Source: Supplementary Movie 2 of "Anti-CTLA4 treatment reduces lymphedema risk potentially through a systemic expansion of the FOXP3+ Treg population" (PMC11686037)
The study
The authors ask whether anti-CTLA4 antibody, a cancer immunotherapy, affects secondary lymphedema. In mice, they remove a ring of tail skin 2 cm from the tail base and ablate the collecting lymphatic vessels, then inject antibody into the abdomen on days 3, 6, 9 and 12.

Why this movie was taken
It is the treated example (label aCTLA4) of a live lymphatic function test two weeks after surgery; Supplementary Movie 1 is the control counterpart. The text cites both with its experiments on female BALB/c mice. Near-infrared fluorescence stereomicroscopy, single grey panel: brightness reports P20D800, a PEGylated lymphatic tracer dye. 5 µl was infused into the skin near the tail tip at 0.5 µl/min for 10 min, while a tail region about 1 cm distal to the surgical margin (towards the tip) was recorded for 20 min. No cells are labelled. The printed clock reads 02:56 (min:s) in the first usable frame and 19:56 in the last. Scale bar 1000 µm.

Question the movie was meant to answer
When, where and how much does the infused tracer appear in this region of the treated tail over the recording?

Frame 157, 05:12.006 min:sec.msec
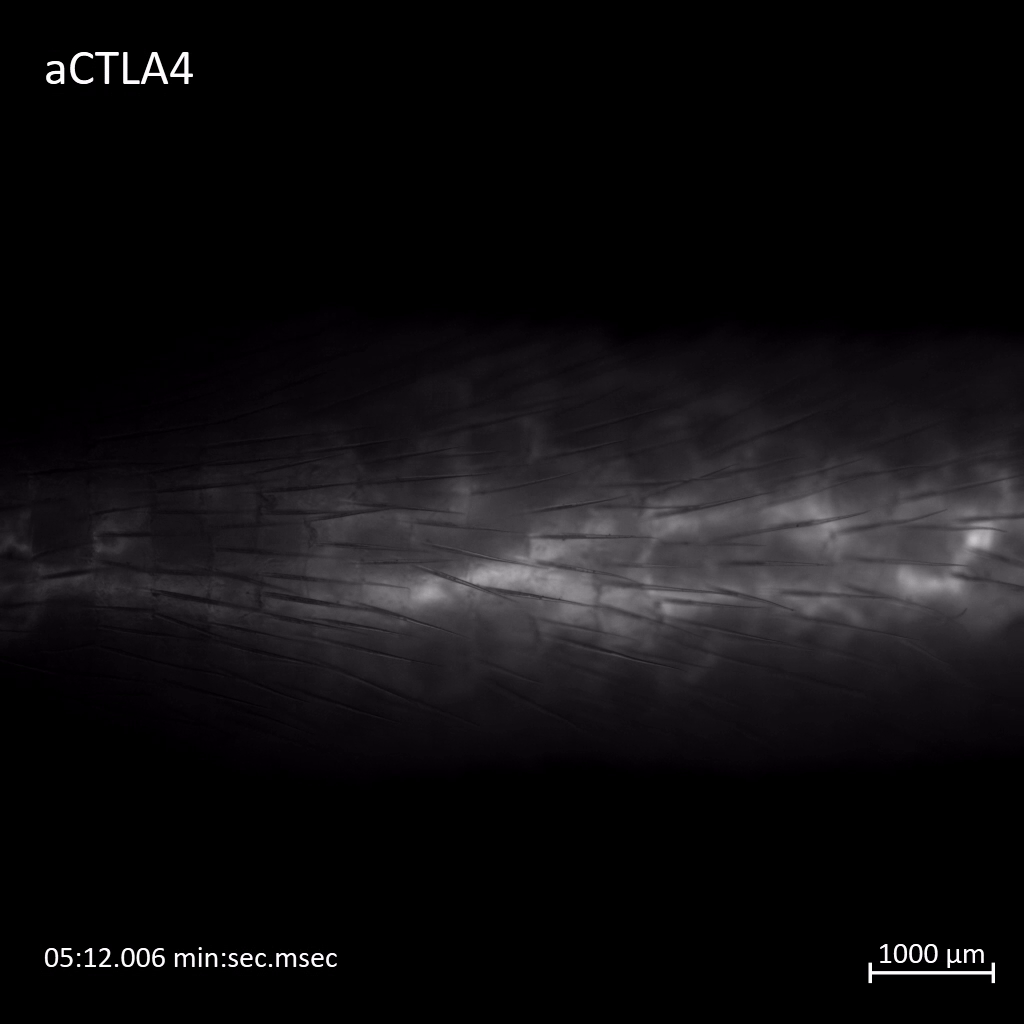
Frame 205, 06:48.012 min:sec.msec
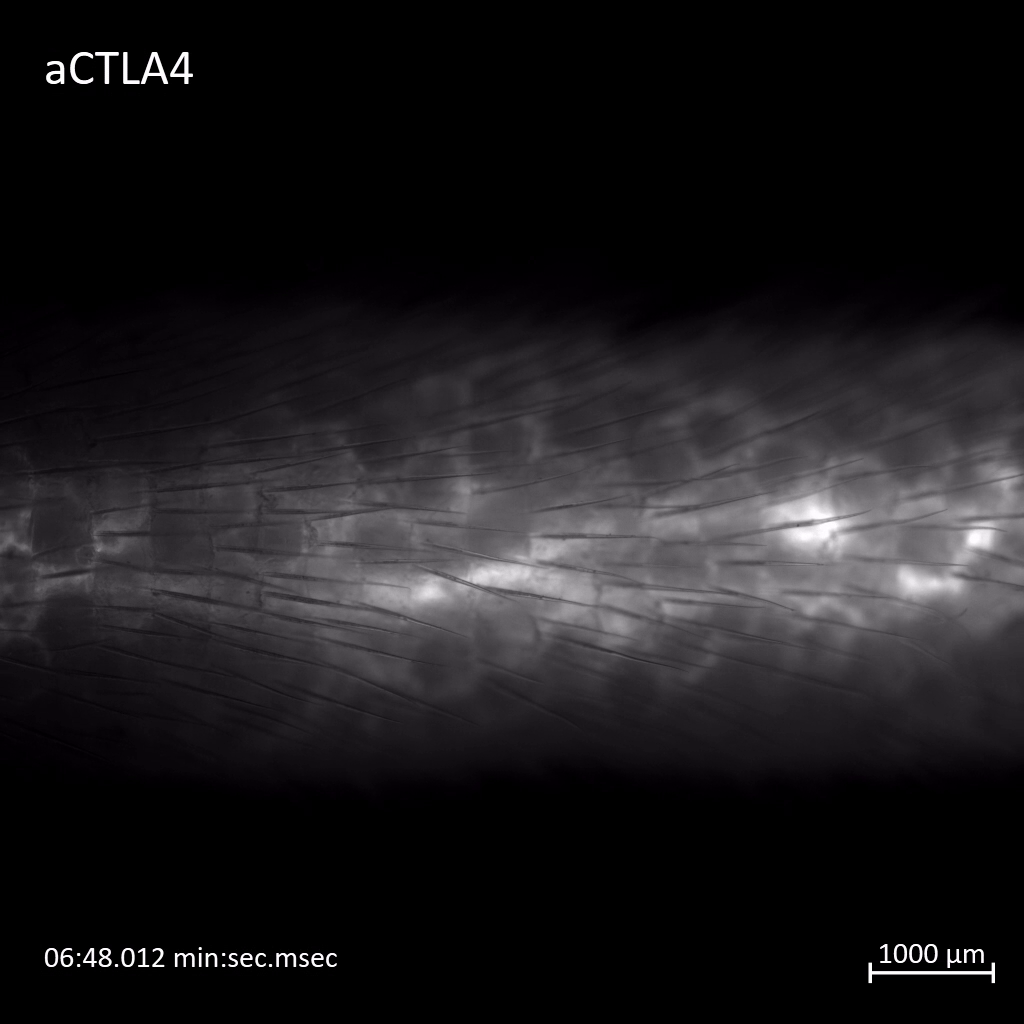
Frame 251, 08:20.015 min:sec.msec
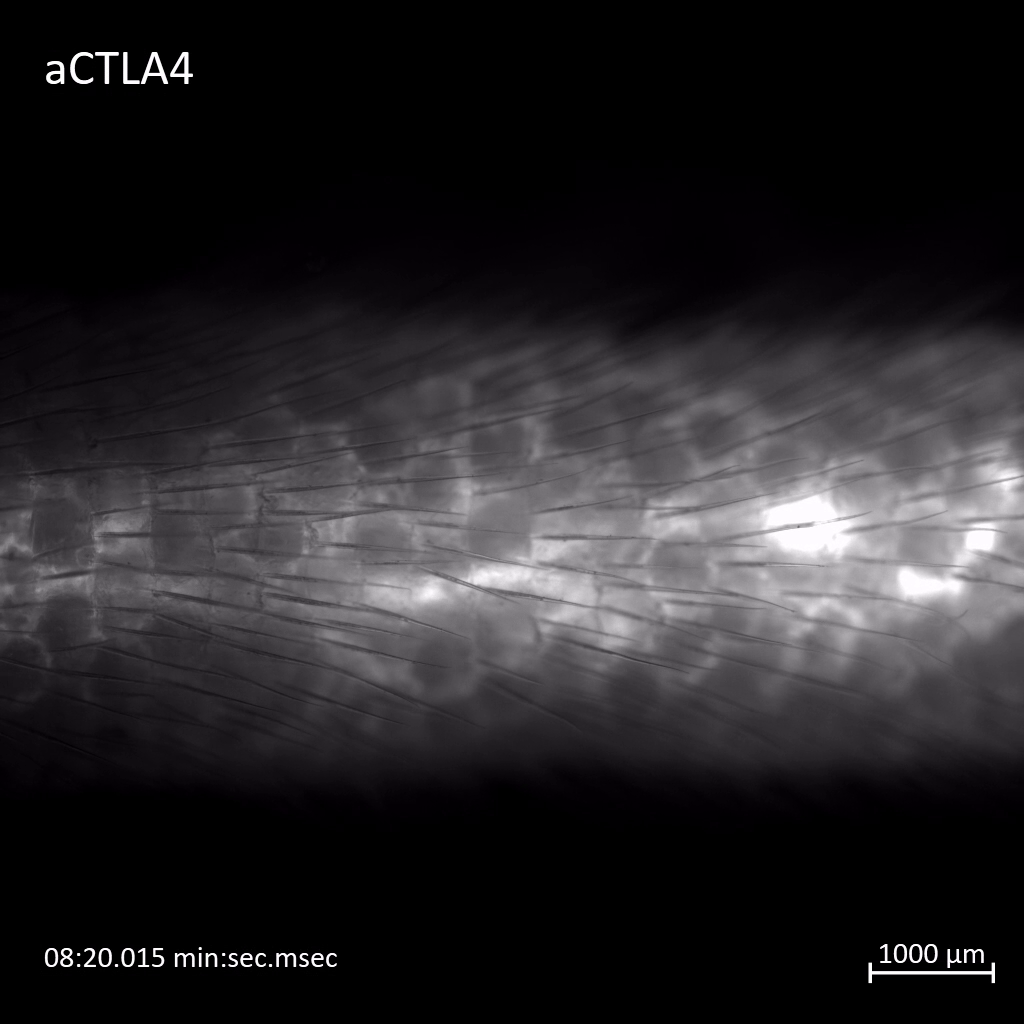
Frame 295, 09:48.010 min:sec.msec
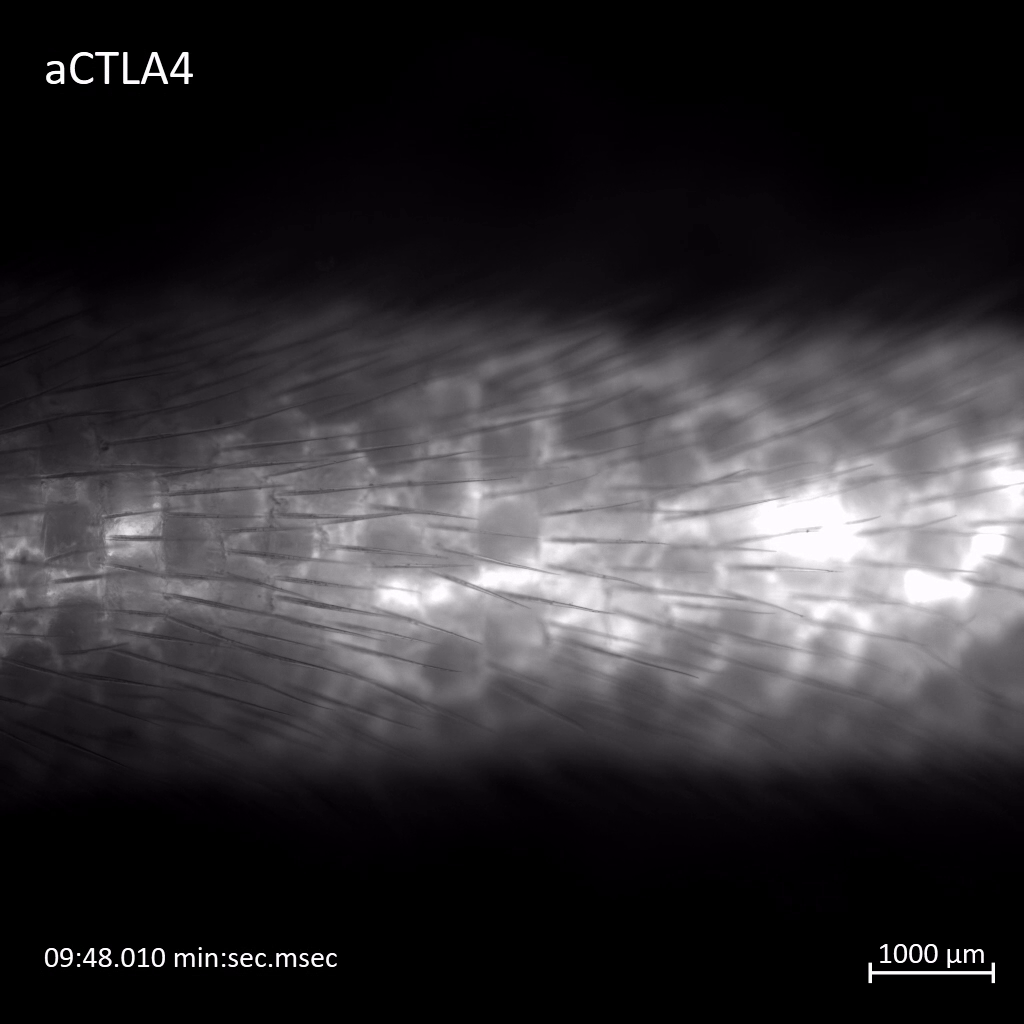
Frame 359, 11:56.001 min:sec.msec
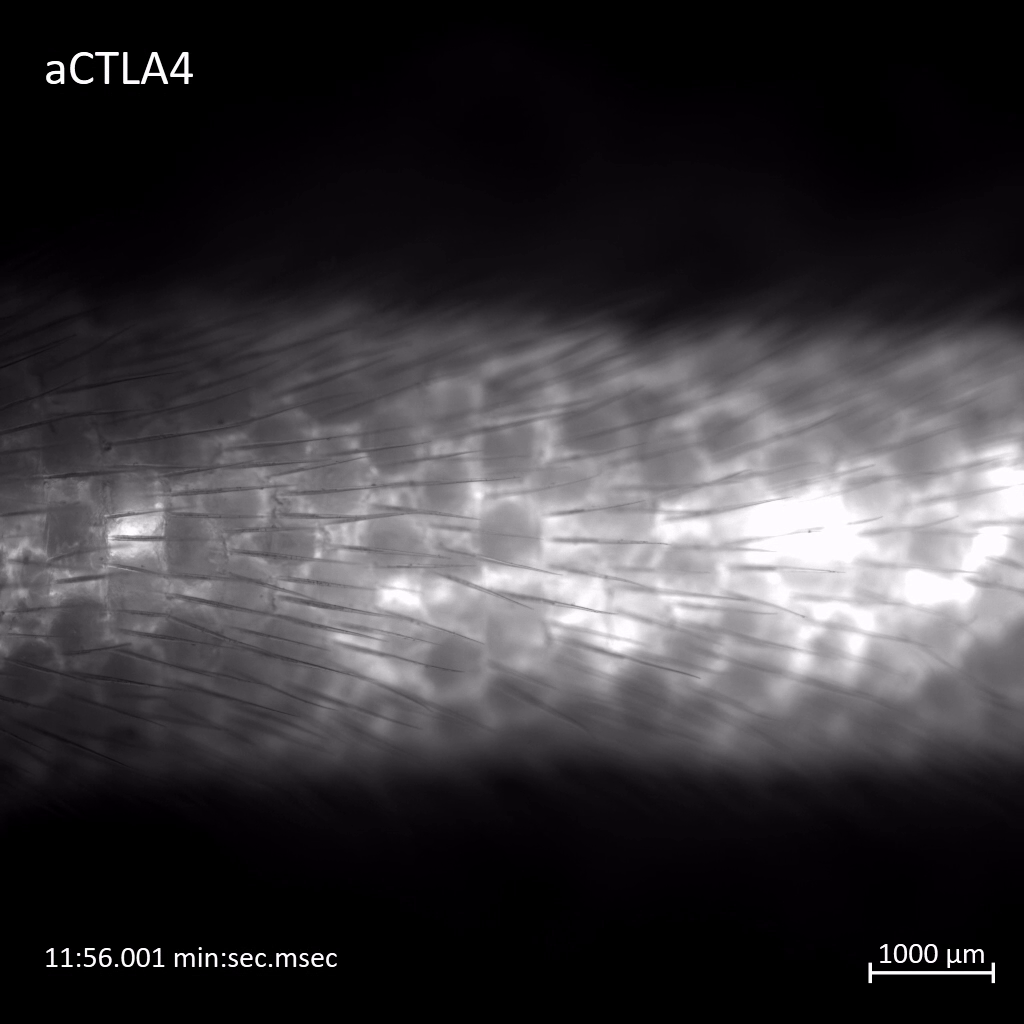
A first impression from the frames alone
One fixed skin site begins as an ordinary patch and becomes the largest tracer store. Seen: at 04:22 this site is dimmer than the two patches closer to the tip; it brightens sharply between 05:20 and 06:48, saturates, and its bright area grows to about 1.1 mm by 11:56 without moving. Inference: such late, point-like growth fits an outlet where a deeper vessel or precollector with incompetent valves refluxes into skin capillaries, or a local leak. General seepage should load neighbours more evenly. Glare exaggerates the final spread but not the early onset.

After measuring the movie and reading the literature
One skin patch keeps filling while others slow
In one treated mouse tail, a skin patch about half a millimetre wide kept taking up tracer while most other measured places slowed and so became the brightest, but a second site in the same tail and some in the control tail also brighten late, and the apparent later spread is mostly camera saturation.

What cannot be tested comes first: the movie shows no feeding vessel, flow direction or valve, so the cause of this patch stays open.

When tracer reaches this stretch of treated tail it lights the skin unevenly. The first reader picked a tip-side patch that starts unremarkable and ends as the brightest. That reversal is real in this one tail. At 04:22 the patch is dimmer than two tip and two left patches; by 06:48 it leads. The gain begins before clipping: no saturated pixel at frame 185, 28 at frame 191. Contrast with surrounding skin falls from 2.41 to 1.98, then climbs to 2.56, while both comparison patches lose contrast. Among 11 measured regions, 2 nearly doubled between frames 157 and 205: this site and one at the right edge. It is therefore unusual, not unique.

Two parts of the description fail. The site does not start late, and its rate rises gently from about 43 to 76 grey levels per minute while most comparators slow. It does not visibly grow: half-maximum area stays near 0.13-0.14 mm2 until clipping, and 1.1 mm is the width of a clipped region. 'Largest store' is untestable after clipping.

Some measurements resist a simple account. The brightest point shifts about 0.17 mm between frames 132 and 157 and the centre drifts, so the later gain may lie beside or beneath the original patch. One tip patch speeds up again. Hair sharpness falls most at this site.

A near-constant footprint argues against a spreading leak, and a doubled ratio to neighbouring skin against a merely thin scale. The patch persists when movement displaces the hairs. I infer a confined piece of dermal lymphatic mesh that keeps loading, about 50% likely. Valve reflux would look alike.

In the control movie, 4 of 6 tested sites lose then regain contrast, but only one holds it, and the four lie close together. With one animal per group, this says only that late focal gain is not confined to treatment.

The paper measures one region at 10 and 20 minutes and describes capillary filling generally. Fig. 3D shows bright foci without comment; Suppl. Fig. 4D shows none marked. Dermal backflow is established, and capillary against collector transport has been measured in mouse-tail lymphedema. Only the filling curve of one patch is left as new: a small detail of a known kind. Unsaturated recording and LYVE1, podoplanin and valve staining at the marked patch would settle it.

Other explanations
1. Reflux from a deep collector or precollector through an incompetent valve (first reader), about 0.27. For: focal gain after arrival, shift of the brightest point, backflow known in obstruction. Against: no feeder or retrograde front seen, onset not late. The needed test (feeder, direction, valve stain) cannot be run. Not excluded.
2. Local leak or interstitial pool, about 0.14. For: smooth blurred patch. Against: half-maximum area does not grow over f119-191. A confined pocket is not excluded.
3. Thin or transparent scale, under 0.05 as sole cause: a fixed window gives a fixed ratio, but site/neighbour goes 0.84 to 1.78.
4. Saturation or glare: explains the late 1.1 mm spread, not the overtaking of the lower tip patch, whose early part precedes any clipping. Display linearity was not verified; a non-linear display is disfavoured because comparison patches lose contrast over similar grey values.
5. Motion or focus, about 0.04. Drift over f132-205 about 1 px; large motion comes later. Against dismissing it: hair sharpness falls most at the site (26%, v 15% right and 20% left over f132-205), which focus change or added diffuse light under the hairs could both give.

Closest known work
Nearest: PMC6639358 (opened by passages): mouse-tail lymphedema NIR; fluorescent area separates capillary from collector transport; leaky, dilated vessels distal to the wound. Same tissue and readout; one collector spared, and no filling curve for a single skin patch in passages read. What is left as new is only that one-patch curve, in one animal.
PMC3979858 (opened by passages): defines dermal backflow as retrograde flow from collectors into initial dermal lymphatics through pressure and valve deficiency; not observed in its obese mice. Same concept, different model.
PMC10898257 (opened by passages): mouse limb lymphedema with dermal backflow, attributed to overloaded superficial capillaries; different site and dye.
PMC13014830 (opened by passages): human NIR movies of reflux distal to the treated site.
PMC3744037 (opened by passages): rat-tail NIR arrival and steady state in two collectors, not skin patches.
PMC5935665 (opened by passages): superficial-deep connection in mouse hindlimb.
PMC8123113 (opened by passages): tail NIR model; only a methods passage found.
Not opened, search result only: PMC8654485, PMC12648505.

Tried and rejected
Optical window as sole cause: ratio changes. Spreading leak: half-maximum area does not grow before clipping. Saturation as cause of the early gain: none by f185. Drift: about 1 px over f132-205. Focus: not fully rejected, hair sharpness falls most at the site. Late onset: rejected. Uniqueness: rejected, right-edge site. Treatment-specific effect: not supported, control has late-gaining sites, one animal per group. First control contrast map failed for memory and was rerun blockwise; its largest blocks are the printed clock and were ignored. Ring geometry differs between movies, so contrast values are not compared across them. Not run: an automatic test of every patch with matched rings, display linearity, any staining.

